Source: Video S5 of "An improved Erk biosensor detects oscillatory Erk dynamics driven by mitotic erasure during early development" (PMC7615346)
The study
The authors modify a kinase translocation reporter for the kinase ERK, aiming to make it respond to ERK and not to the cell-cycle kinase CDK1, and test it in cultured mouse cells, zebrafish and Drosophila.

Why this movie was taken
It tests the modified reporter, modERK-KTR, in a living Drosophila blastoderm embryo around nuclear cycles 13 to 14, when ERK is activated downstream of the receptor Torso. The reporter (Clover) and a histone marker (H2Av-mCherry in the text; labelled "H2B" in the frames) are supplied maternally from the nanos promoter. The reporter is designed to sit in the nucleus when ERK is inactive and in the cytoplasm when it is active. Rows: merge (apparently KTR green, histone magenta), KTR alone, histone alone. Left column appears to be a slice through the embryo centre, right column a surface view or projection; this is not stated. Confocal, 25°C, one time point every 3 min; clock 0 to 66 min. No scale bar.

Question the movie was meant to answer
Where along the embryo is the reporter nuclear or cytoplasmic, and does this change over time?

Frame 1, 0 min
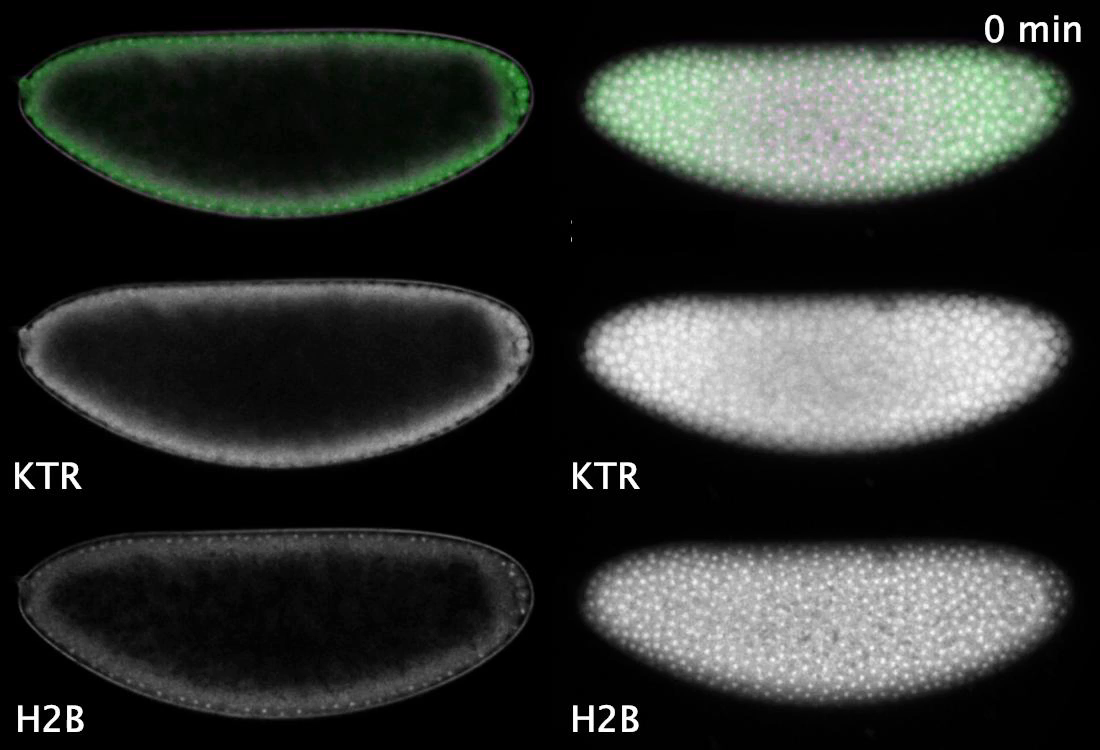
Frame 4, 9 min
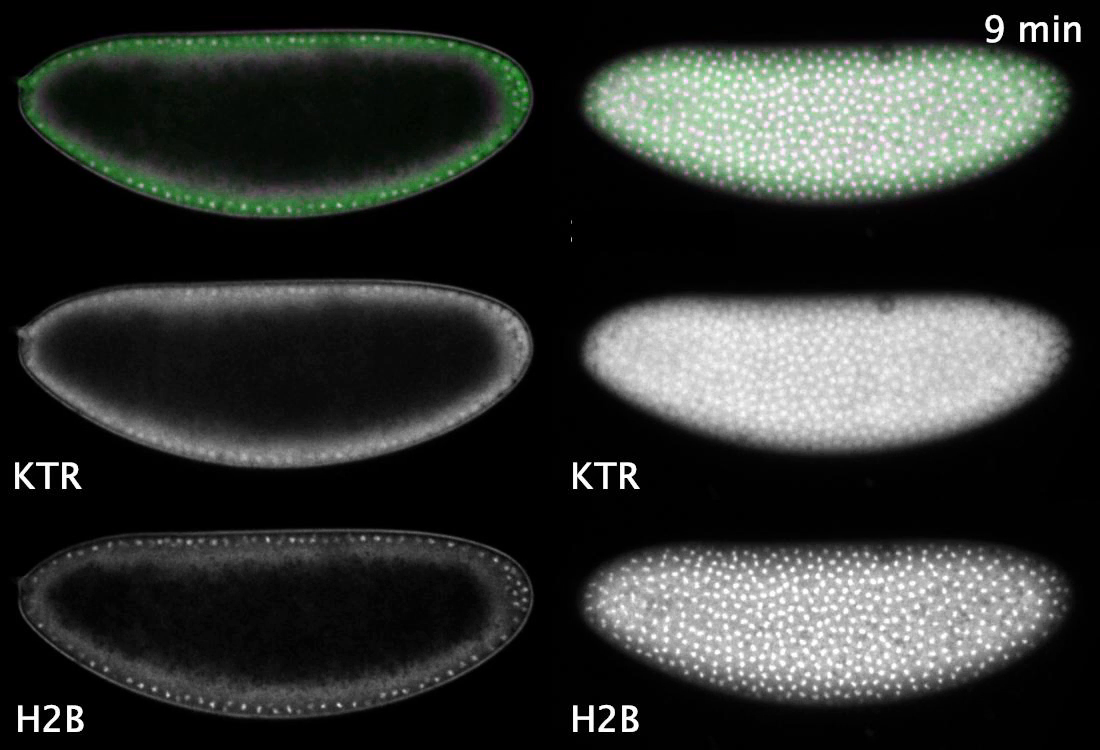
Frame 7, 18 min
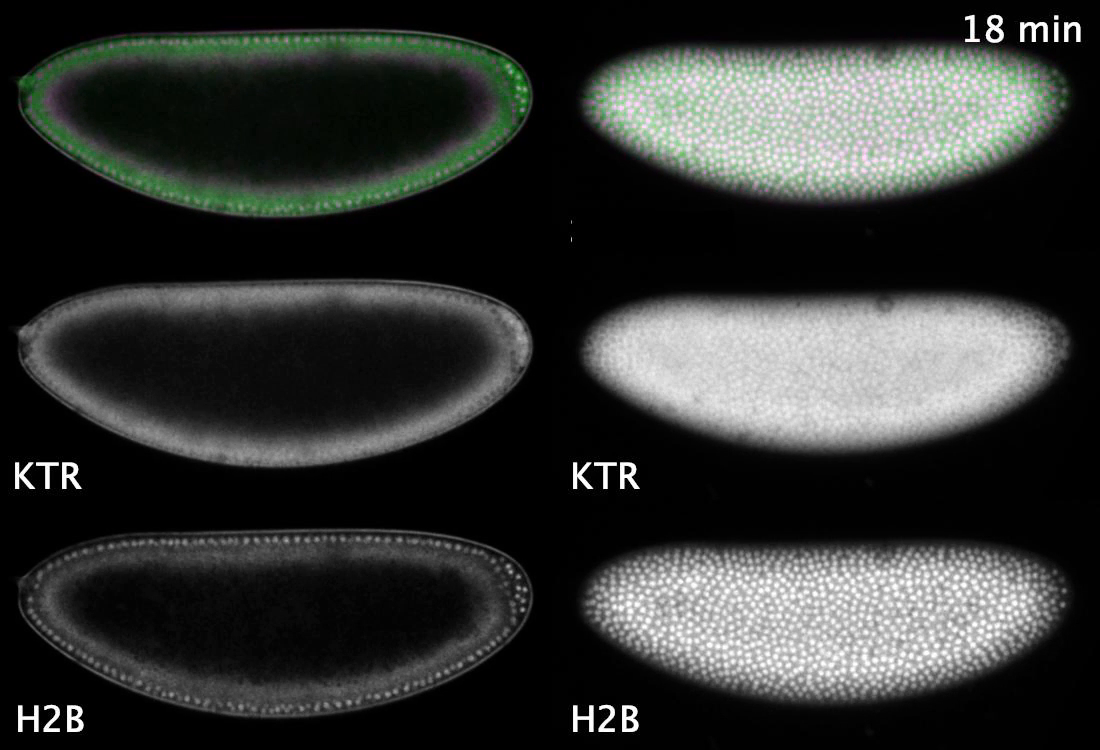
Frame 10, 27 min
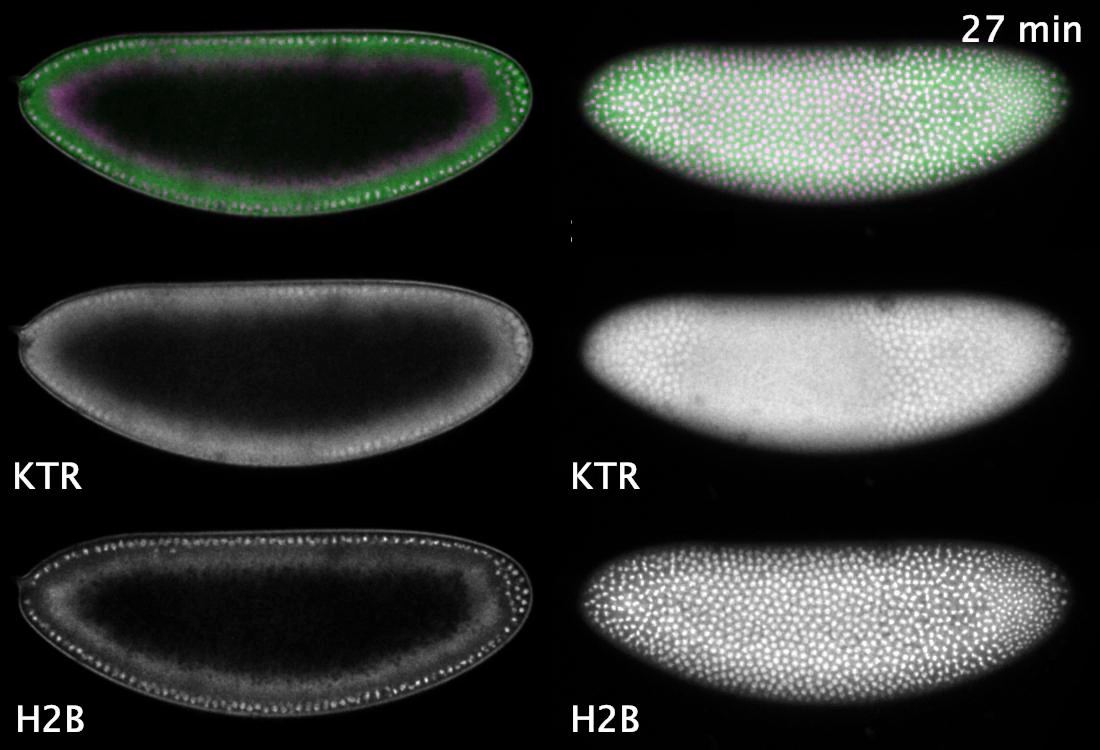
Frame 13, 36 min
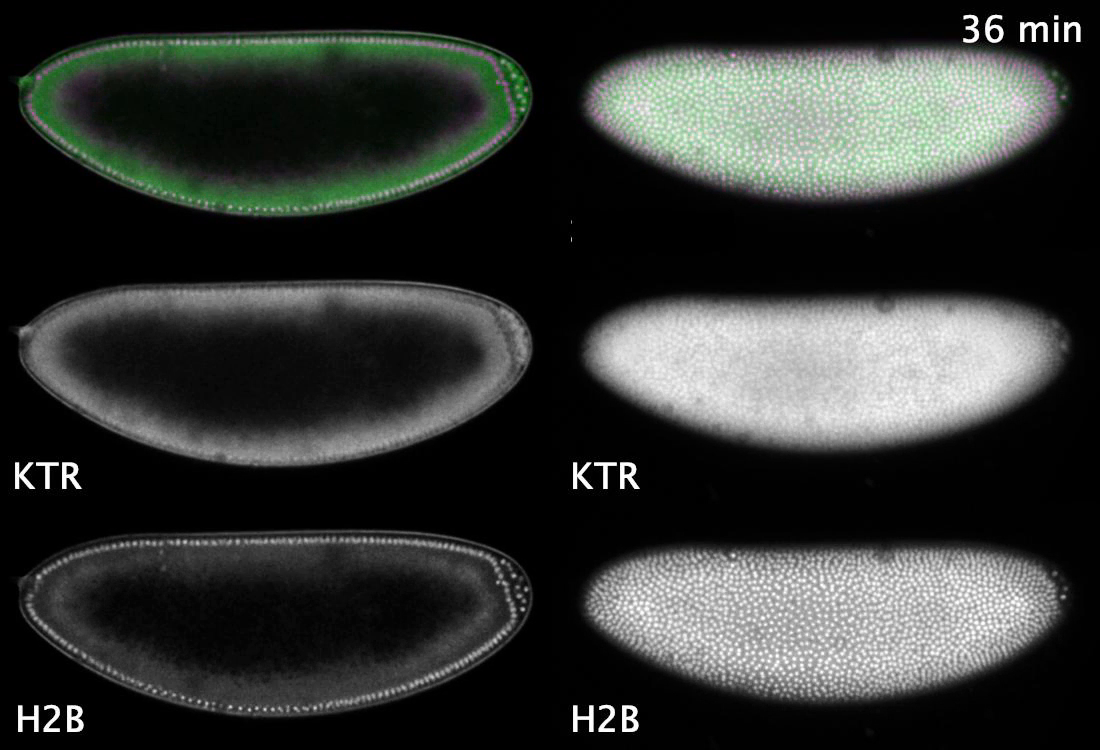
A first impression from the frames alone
Trunk nuclei lose KTR contrast shortly before each mitosis, ahead of the bright patches. Seen: trunk nuclei hold KTR at 3 and 21 min, become nearly level at 6 and 24 min while histone figures are still round interphase-like nuclei, then show bright mitotic patches. No such fade occurs in the long interphase from 39 to 66 min. Inference: this may be residual phosphorylation by CDK1 or another mitotic kinase, a brief embryo-wide rise in ERK activity, or a change in import and export in early prophase. It matters because the reporter was designed to ignore CDK1, and the fade could make the cycle 13 polar domains look wider than they are.

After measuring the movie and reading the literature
ERK sensor loses nuclear signal before division
In one fly embryo, an ERK sensor redesigned to ignore the cell-cycle kinase CDK1 gradually lost its nuclear enrichment in the trunk, where ERK should be off, during division cycle 13, regained it at mitosis, and showed no comparable loss in early cycle 14; the cause is untested.

What is missing comes first: this is one embryo, and no test of cause (CDK1 or MEK inhibition, a non-phosphorylatable reporter in flies, the original reporter on film) is available. The only other fly movie does not reach the mid-trunk.

In a fly blastoderm, Torso activates ERK at the two ends. A reporter that leaves nuclei when ERK is active should stay nuclear in the trunk, and this version was altered so that CDK1 would no longer move it.

The fade is real in this embryo. Trunk nuclei begin cycle 13 with 6.4% more reporter signal than their surroundings, then 5.9, 3.8, 1.7 and 0.6% at 18, 21, 24 and 27 min, and jump to 11.6% at mitosis. All six trunk bins fall between 15 and 24 min. Nuclei below zero go from 0/153 to 50/136, against at most 5/243 in cycle 14. Cycle 12 shows one matching step, in 6/6 bins. Cycle 14 has only a small early dip, 6.0 to 4.8%. Histone signal in the same nuclei rises while the reporter falls, so focus and blur do not explain it. The mid-embryo slice also falls. The first reader's timing needs correcting: in cycle 13 the loss is gradual over about 9-12 min.

What is seen is levelling. Most trunk nuclei, 86/136, are still above zero at 27 min, and a slightly negative mid-slice value did not survive a null test. Active exclusion in the trunk is therefore not claimed.

The cytoplasmic domain widens at the same time: the anterior boundary moves from 20% to 29% of embryo length between 18 and 24 min, but lies near 16-18% in cycle 14.

The cause is open. Residual CDK1 sensitivity leads at about 40%: Cdk1 is active in early S phases and drops at the MBT, and the phosphorylation sites were kept. Nuclear growth or transport, about 30%, fits levelling, though nuclei stop widening at 21 min while the fade continues. Real ERK activity, about 20%, fits the inward-moving boundary; in S7, exclusion behind the pole deepens before mitosis (8/9 nuclei), but that region is excluded in cycle 14 too (10/11).

The paper says the modified reporter shows the expected pattern in both cycles, from single stills; its mitotic erasure is the opposite movement at the pole. Its finding that the unmodified reporter is CDK1-sensitive is the nearest known result. What remains new is a progressive loss with the modified reporter within cycle 13: a caution about when to read it, not a demonstrated CDK1 effect.

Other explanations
1. Nuclear growth or changed import/export, about 30%. For: H2Av half-width grows 1.9 to 2.4 px over 15-21 min in cycle 13 but 1.5 to 1.6 px in early cycle 14; levelling without clear reversal fits dilution. Against: width is flat from 21 to 27 min while contrast falls 3.8 to 0.6; H2Av keeps rising; the AAA reporter stays nuclear before mitosis in zebrafish, a different cell type.

2. Genuine ERK activity, spreading from the poles or briefly embryo-wide, about 20%. For: the boundary moves inward from both ends; in S7 the exclusion behind the pole deepens, 8/9 nuclei; broad dpERK/miniCic domains and diffusion of active components. Against: mid-trunk fades too; published domains change by only about 5% of length from NC11 to NC14. Those were not resolved within a cycle in the passages I read, so this stays open.

3. Early envelope leakage as main cause, about 7%. For: levelling is what leakage predicts. Against: the decline begins 9-12 min before mitosis and H2Av is retained. It may add to the last step.

4. Imaging artefact, about 3%. Against: two views, two baselines, opposite H2Av trend, no saturation.

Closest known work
NEAREST: PMC7615346 (opened, source). It reports that the unmodified ERK-KTR responds to CDK1 and is only weakly nuclear along the fly embryo in cycle 13, improving in cycle 14. Same tissue, cycle and direction. Left as new: the modified reporter, said to be correct in both cycles, loses trunk contrast progressively within cycle 13, in one embryo.
PMC12356409 (opened, passages): dpERK, miniCic and Torso sensor widths by cycle, about 5% retraction NC11-NC14; its sensor images were taken once per cycle; no within-cycle trunk loss in passages read.
PMC5963817 (opened, passages): Cdk1 activity in early S phases and its drop at the MBT; no ERK reporter.
PMC9167624 (opened, passages): original Drosophila ERK-KTR; no blastoderm or CDK1 test in passages returned.
PMC2578877 (opened, passages): Bicoid nuclear in interphase, dispersed in mitosis.
Not read: Deneke et al. 2016 (Cdk1 waves), seen only as a reference in PMC6027435.

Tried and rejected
- Bleaching, focus, saturation, display scaling: rejected (H2Av rises in the same nuclei).
- Bright and dark nuclei averaging to zero: KTR texture SD falls to about 2% in the trunk.
- Mitotic erasure as the cause: opposite sign.
- My earlier claim that the mid-slice and S7 show true exclusion, against leakage: withdrawn. The mid-slice null also goes negative with one baseline, and S7's region is excluded again in cycle 14.
- My earlier S7 position of 18-30% of length: withdrawn; there is no scale and the magnification differs.
- S7 as an early-time crop of S5: frame matching gave weak, inconsistent correlations and nuclei and tip look different; probably another embryo, not proven.
- S7 timing: the clock reads 1 min per frame, yet the Figure S6A legend says 3 min and mitosis advances frame for frame like S5. I do not use its minutes.
- First S7 measurement was unstable at the tip.
- Searches for a published within-cycle fade or inert NLS control in the blastoderm gave no match.

